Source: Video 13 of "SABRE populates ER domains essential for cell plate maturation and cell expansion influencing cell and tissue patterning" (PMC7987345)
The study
The authors delete the SABRE gene in the moss Physcomitrium patens and use live imaging to study how its loss affects cell growth and cell division. Here the cells are in protonemata, filaments one cell wide.

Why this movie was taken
To follow membrane and cell wall material at the developing cell plate, the new partition built between daughter cells. Two dividing cells are shown side by side: control (left, labelled "control") and SABRE deletion mutant (right, labelled "sabre null"). Green is FM4-64, a lipophilic dye that labels endocytic membranes; magenta is aniline blue, a dye specific for the wall polysaccharide callose. Both dyes are in the medium. Each frame is a medial confocal section. The printed clock runs from 0 to 3840 sec; the frame interval is not stated. Scale bar 5 µm. The control panel is empty in the last frame, probably because its recording is shorter (not stated).

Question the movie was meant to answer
How does each dye's signal at the cell plate change over time, and does this differ between control and mutant?

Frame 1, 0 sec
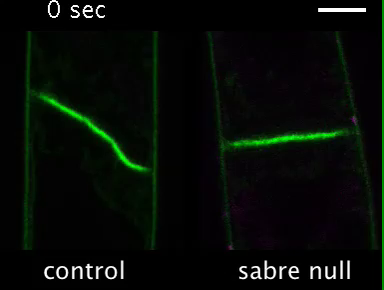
Each of these protonemal cells is finishing division by building a cell plate, the membrane-bound partition that will become the wall between two daughters. In plant cells generally, the phragmoplast, an array of microtubules and actin, guides secretory vesicles to the division plane. They fuse into a membrane network that expands outward to the parental wall. Callose is then typically deposited inside the network, where it is thought to help flatten and stiffen it before cellulose and other lasting polymers take over. FM4-64 therefore follows plate membrane, while aniline blue reports when and where callose accumulates. The experiment asks whether losing SABRE disturbs either step.

Both cells are already late in plate assembly. FM4-64 labels a nearly continuous plate across each cell, much more strongly than the side membranes, as expected where much membrane has been packed into a thin layer. The signal fades at the margins, most clearly at one end in each cell, so attachment to the parental wall is probably incomplete or very recent. Neither plate shows detectable callose; the mutant has only small aniline blue spots along its side walls. The control plate is oblique and bent, the mutant's nearly transverse, but oblique partitions are normal in some moss protonemata, so one pair cannot tie this difference to SABRE. At this point, the mutant has clearly delivered membrane across the division plane.

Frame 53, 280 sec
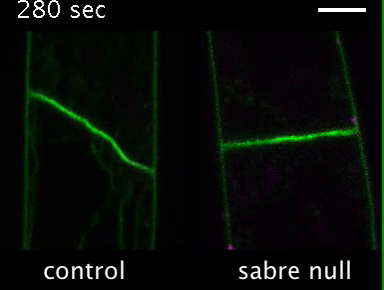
Both cells complete the outward growth of the plate, as FM4-64-labelled membrane fills the marginal gaps and meets the parental walls. The control joins its first wall at about 80 to 100 sec and the opposite one at about 140 to 200 sec; the mutant closes its last gap by about 240 to 280 sec. Since they started at unknown stages, this does not show a delay. Loss of SABRE has not prevented this cell's plate from reaching the wall.

The control plate also narrows, as expected if its membrane network is flattening and excess membrane is being retrieved, though dye bleaching could contribute to any dimming. From about 200 to 240 sec, faint aniline blue overlaps FM4-64 at the end that attached first, probably the first callose. The mutant plate shows no clear callose yet, and its wall spots persist.

Faint, shifting membranes in the control daughter below the plate are probably tonoplast bordering cytoplasmic strands, rearranging around the large, dark vacuole as the phragmoplast's work ends.

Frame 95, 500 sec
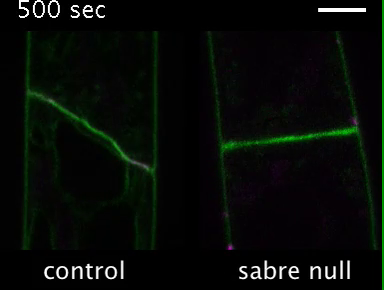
The control plate is now turning into young wall. Callose deposition strengthens at the end where it began and spreads inward along the straight segment there. Between about 320 and 400 sec, aniline blue also appears at the opposite end, which joined its wall later, while the middle is still mostly FM4-64-labelled membrane. Each end thus gains callose roughly 100 to 200 sec after its own attachment, perhaps because callose synthase is delivered or activated there once the plate has joined the wall.

FM4-64 meanwhile falls by more than half along the middle of the control plate since the start but by only about a fifth along the side membranes, so bleaching alone is an unlikely cause. Removal of surplus membrane as the plate flattens is more likely.

Over the same period, the mutant plate stays strongly FM4-64-labelled. Its middle begins to lose dye while its late-joining end keeps what it gained, so its membrane turnover also appears to start in the middle. No clear callose appears, and the neighbouring wall spot was there from the start. This fits delayed or reduced callose deposition without SABRE, but a difference in starting stage remains possible.

Below the control plate, a rounded vacuolar lobe, probably bounded by tonoplast, comes to lie close against the new partition as the cytoplasmic strands rearrange.

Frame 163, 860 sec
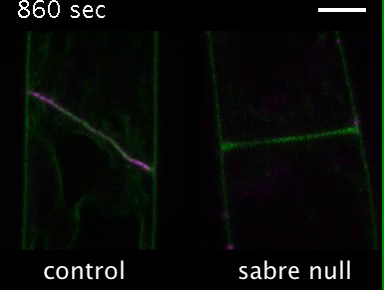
The control partition is now gaining callose along its whole length. Aniline blue spreads inward from both attached ends, reaches the middle from about 600 sec and by about 860 sec overlaps the remaining FM4-64 there, while the ends stay richest. The plate's bends soften only a little more. Most of their straightening came earlier, before callose was detectable in the middle, so tension or membrane flattening probably did more of it than callose. Tonoplast-like membranes below keep rearranging.

The mutant plate thins and loses FM4-64, by more than half in its centre, leaving thicker, membrane-rich ends. Its side membranes dim too, by nearly a third, so bleaching contributes, but the larger loss on the plate suggests that it is also retrieving membrane and flattening. Still no clear callose appears along it.

Wall attachment gives a shared reference: the control showed callose by roughly 100 sec after attachment, whereas the mutant has none clear nearly 600 sec after. Starting stage alone now explains this poorly. Slower delivery or activation of callose synthase without SABRE is one explanation; the wall spots suggest that aniline blue reaches the mutant's side wall, but not necessarily its plate.

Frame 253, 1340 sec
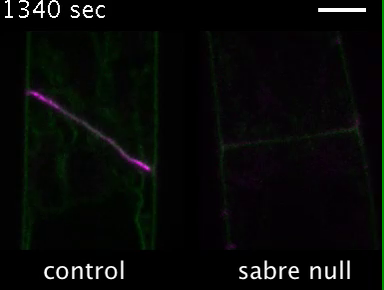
The control partition is still adding callose to a wall that is already in place. Aniline blue intensifies most in the two end segments and rises slowly in the middle, where FM4-64 is now weaker relative to callose. The end-rich pattern therefore persists well after attachment, perhaps because synthase remains more abundant or active there. The plate's remaining bend near one end hardly changes, so added callose is not visibly straightening it further. Tonoplast-like membranes nearby form and lose rounded lobes within minutes, so the daughter's cytoplasm stays active beside a stable partition.

The mutant plate loses most of its FM4-64, including its membrane-rich ends, and falls nearly to side-membrane level. Those side membranes dim as well, from bleaching or focal drift, but less than the plate, so the plate is probably still shedding surplus membrane. As this membrane signal falls, very faint aniline blue emerges at both attached ends from about 1,000 to 1,100 sec, roughly 750 to 850 sec after attachment. It is barely above the surroundings in any single frame, but it rises while FM4-64 falls, so dye overlap does not explain it. The mutant has probably begun callose deposition at its margins, late and weakly.

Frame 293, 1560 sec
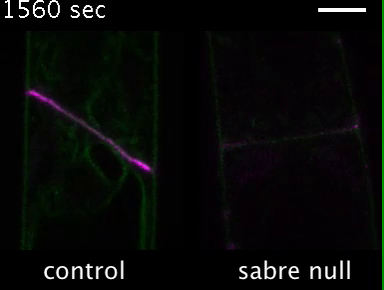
The mutant plate is now slowly accumulating callose at both attached ends. The faint aniline blue there grows by more than half over these 220 sec: it sharpens at the junction near the old wall spot and becomes a short streak at the opposite end, which had no such spot. The old spot itself has faded to about a third of its starting brightness, so the junction signal is separate material. The control showed callose about 100 sec after attachment; here it is only now becoming visible by eye, roughly 1,300 sec after. Its position at both ends matches the control's early pattern, so callose synthesis without SABRE is delayed and weakened in this cell rather than abolished.

The control partition keeps adding callose slowly, mostly evening out its middle as FM4-64 declines there, while its ends remain richest. From about 1440 sec, a probable vacuolar lobe below the plate swells from a narrow slit to a rounded compartment about 5 µm long. The partition does not visibly bend beside it, so it stays mechanically stable while tonoplast remodels.

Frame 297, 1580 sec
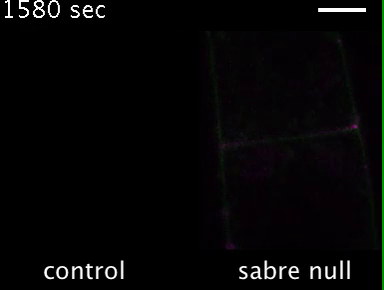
The mutant's faint callose signal persists at both attached ends of its plate 20 sec later, as expected if the slow rise there is continuing. Aniline blue looks brighter at the junction beside the old wall spot, but one step this short cannot separate new synthesis from noise or a small focus shift. The middle of the plate still shows mainly weak FM4-64, with little or no clear callose, so any deposition remains confined mostly to the margins.

The control recording has evidently ended after 1560 sec; its blank panel does not mean the partition lost callose or membrane. Its last state, callose along the whole plate with the middle at roughly a third of the ends, becomes the fixed reference. From here the mutant can show whether callose eventually spreads inward without SABRE, but not how a control wall of the same age would look.

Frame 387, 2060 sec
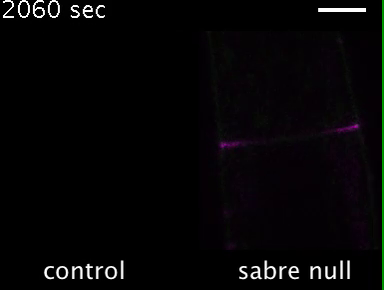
Callose deposition is now clearly under way in the SABRE mutant, confirming that the faint earlier signal was a real, late onset. Aniline blue strengthens progressively at both attached ends, and by 2060 sec bright segments reach roughly 3 to 4 µm inward from each side wall. The older spots on the lower side wall do not brighten, so a general gain in dye signal or a focus change is unlikely to explain the rise.

The mutant therefore keeps the control's margin-first pattern, but its middle still has little detectable callose about 1,800 sec after attachment; the control's middle had it within roughly 700 sec. Callose synthase probably becomes active first near the margins without SABRE, with its arrival or activation delayed. Slow dye entry from the side walls could also produce an inward gradient.

FM4-64 nearly disappears from the plate, but the side membranes fade too, so bleaching probably contributes and further membrane retrieval cannot be inferred. The plate stays straight and attached despite its callose-poor middle.

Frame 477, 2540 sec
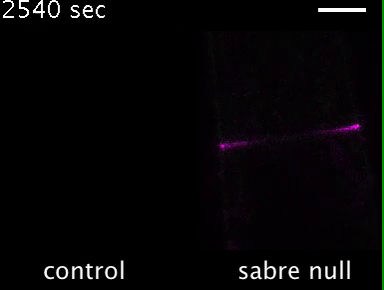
The SABRE mutant keeps adding callose mainly where it began, at the two attached ends of its plate. Aniline blue rises there by roughly 40 to 60%, but the bright segments advance little, still reaching only about 3 to 4.5 µm inward. A faint trace across the middle grows in about the same proportion, so some callose is being made there too, at less than a tenth of the level at the ends.

The control's middle held more than a quarter of its end signal about 600 sec after callose first appeared; the mutant's is far below that well over 1,000 sec after its own first trace. A late start alone therefore does not explain the difference: filling of the centre is also slow in this cell, probably because little active callose synthase works there. Slow dye entry becomes less likely, since a small dye should have evened out more over micrometres, although binding at the ends could hold it back.

FM4-64 is now almost gone from side membranes too, so it no longer reports membrane removal. The callose-rich ends remain aligned and attached.

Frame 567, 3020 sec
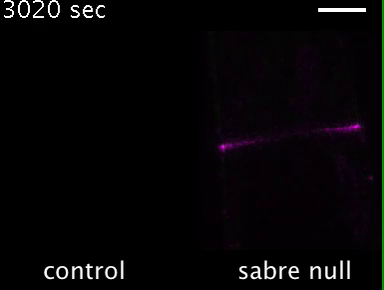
The SABRE mutant's callose deposition is nearing a plateau at the attached ends but continues in the centre. Aniline blue at the ends rises by only about 5 to 10%, while the faint central trace strengthens by about 40%. The centre still holds only about a tenth of the end signal some 2,750 sec after attachment, but it is filling slowly rather than arrested. The flat signal at the ends does not prove that synthesis has stopped there, because bleaching or callose turnover could balance it. Some enrichment at the ends is normal: in another control recording of this study, the ends stayed three to four times richer than the middle about 30 min after callose appeared.

The partition also begins to bow toward the daughter whose side wall carries the old spot. From about 2,500 sec its middle moves by roughly 0.4 µm, turning a very slight curve the other way into a sag of about 0.35 µm, while both ends stay anchored. A callose-poor centre may be too compliant to resist a small pressure difference between the daughters, although cytoplasmic movement or a slight focus shift could also produce this. FM4-64 is too faint to show whether the central membrane has changed.

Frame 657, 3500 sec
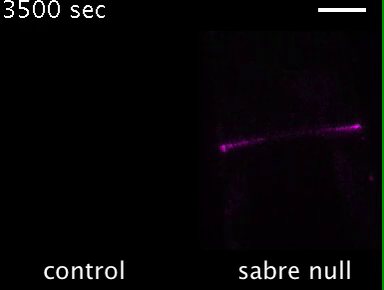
The SABRE mutant's partition is approaching a steady state, with callose still concentrated at its two attached ends. Aniline blue there varies little beyond flicker, and the central trace gains only about a tenth over these 480 sec, leaving the centre near a tenth of the end level about 3,200 sec after attachment. Little active callose synthase probably works there, though some still does.

The clearest local change is at the junction opposite the old wall spot, where callose is building a small foot, under 1 µm long, along the parental wall. Synthesis may therefore continue where new and old walls are being joined, though a slight tilt or focus shift could also expose more of the junction.

The bow deepens slightly, to about 0.4 µm by around 3,360 sec, and then holds, so a passing cytoplasmic push is less likely. The partition may have settled into a balance with a small pressure difference, or stiffened in this shape through polymers these dyes do not report. Faint, shifting patches in both daughters, probably chloroplasts or cytoplasm out of focus, show that their contents are still moving.

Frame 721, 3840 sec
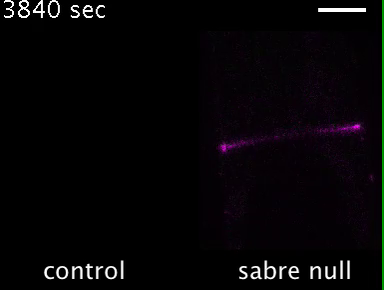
The SABRE mutant's partition changes very little over these last 340 sec. Aniline blue at both junctions is level, but the weak central trace gains about another quarter, reaching roughly an eighth of the end signal about 3,550 sec after attachment, so slow deposition in the centre continues. The callose foot opposite the old wall spot also strengthens slightly along the parental wall, so it is probably real material at the joint between new and old walls. The bow holds at about 0.4 µm, which fits a mechanically settled partition. Faint patches in the lower daughter still shift near the side wall, probably cytoplasm or chloroplasts moving around the vacuole.

Overall, this mutant cell delivered membrane and attached its plate, but callose first appeared there roughly 700 sec later after attachment than in the control. It then rose more slowly and remained sparse centrally, whereas the control gained it along the whole plate, with richer ends. SABRE is therefore probably needed for timely, full callose deposition, perhaps through synthase delivery or activation. One cell per genotype cannot establish this alone.

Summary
Moss protonemal cells divide by assembling a membrane cell plate, joining it to the parental wall and converting it into wall. FM4-64 follows the membrane and aniline blue the callose. At 0 sec both plates nearly spanned their cells without detectable callose; both reached the side walls by about 240 to 280 sec. In the control, callose appeared by about 240 sec at the end that attached first and between about 320 and 400 sec at the other. It extended along the whole plate by 860 sec and kept rising until recording ended at 1560 sec, while FM4-64 declined. The SABRE mutant's plate also thinned and lost FM4-64, but only a faint callose trace emerged at its ends from about 1,000 to 1,100 sec, becoming visible by eye around 1340 to 1560 sec. It strengthened through 2540 sec and then levelled off at the ends. The centre kept filling slowly but stayed callose-poor at 3840 sec, at about an eighth of the end signal. SABRE loss therefore spared membrane delivery and attachment in this cell, but callose came late and weakly, perhaps because synthase delivery or activity is impaired.

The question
The movie answers this partly. FM4-64 is strong on both plates at 0 sec and then falls, similarly in kind but somewhat later in the mutant. By 1580 sec the mutant's plate and side membranes are both dim, so bleaching limits what this says about membrane retrieval. Callose differs clearly: at 860 sec it lines the control plate and is not detectable on the mutant's. In the mutant it is faint at 1580 sec and obvious but concentrated at the ends at 2540 and 3840 sec. Relative to attachment, its first trace comes roughly 700 sec later than in the control, and a bright signal more than 1,000 sec later. End enrichment itself is not a mutant trait: this control and another control recording of the study both keep ends about three times richer than the middle. One cell per genotype, unknown starting stages and no control after 1560 sec prevent a general conclusion.

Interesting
1. Callose signal appears first at attached margins in both cells, and in the control each end gains it after its own attachment. In Arabidopsis roots callose instead starts from the plate centre (PMC8825336). Synthase may act first at the moss margins, or the plate interior may become accessible to aniline blue only after fusion with the parental wall. Order: confident; cause: uncertain. Tagged callose synthase, an inert wall-space tracer, and callose antibody on fixed, permeabilised plates would separate these.

2. Both plates lose membrane before much callose is present: the control straightens most before callose reaches its middle, and the mutant thins and loses FM4-64 before its callose is more than a trace. Membrane removal and flattening may not need much callose. Moderately sure, given bleaching and possible undetected callose. Photobleaching controls, a clathrin marker, and electron microscopy of timed plates, with and without callose synthesis inhibition, would test it.

3. The mutant's callose-poor partition bows from about 2,500 sec toward the daughter whose side wall carries the old callose spot, deepens to about 0.4 µm by roughly 3,360 sec and stays bowed. It may be too compliant to resist a small pressure difference. Low confidence, because focus could shift. Three-dimensional imaging of many partitions, with osmotic shifts or ablation of one daughter, would test this.

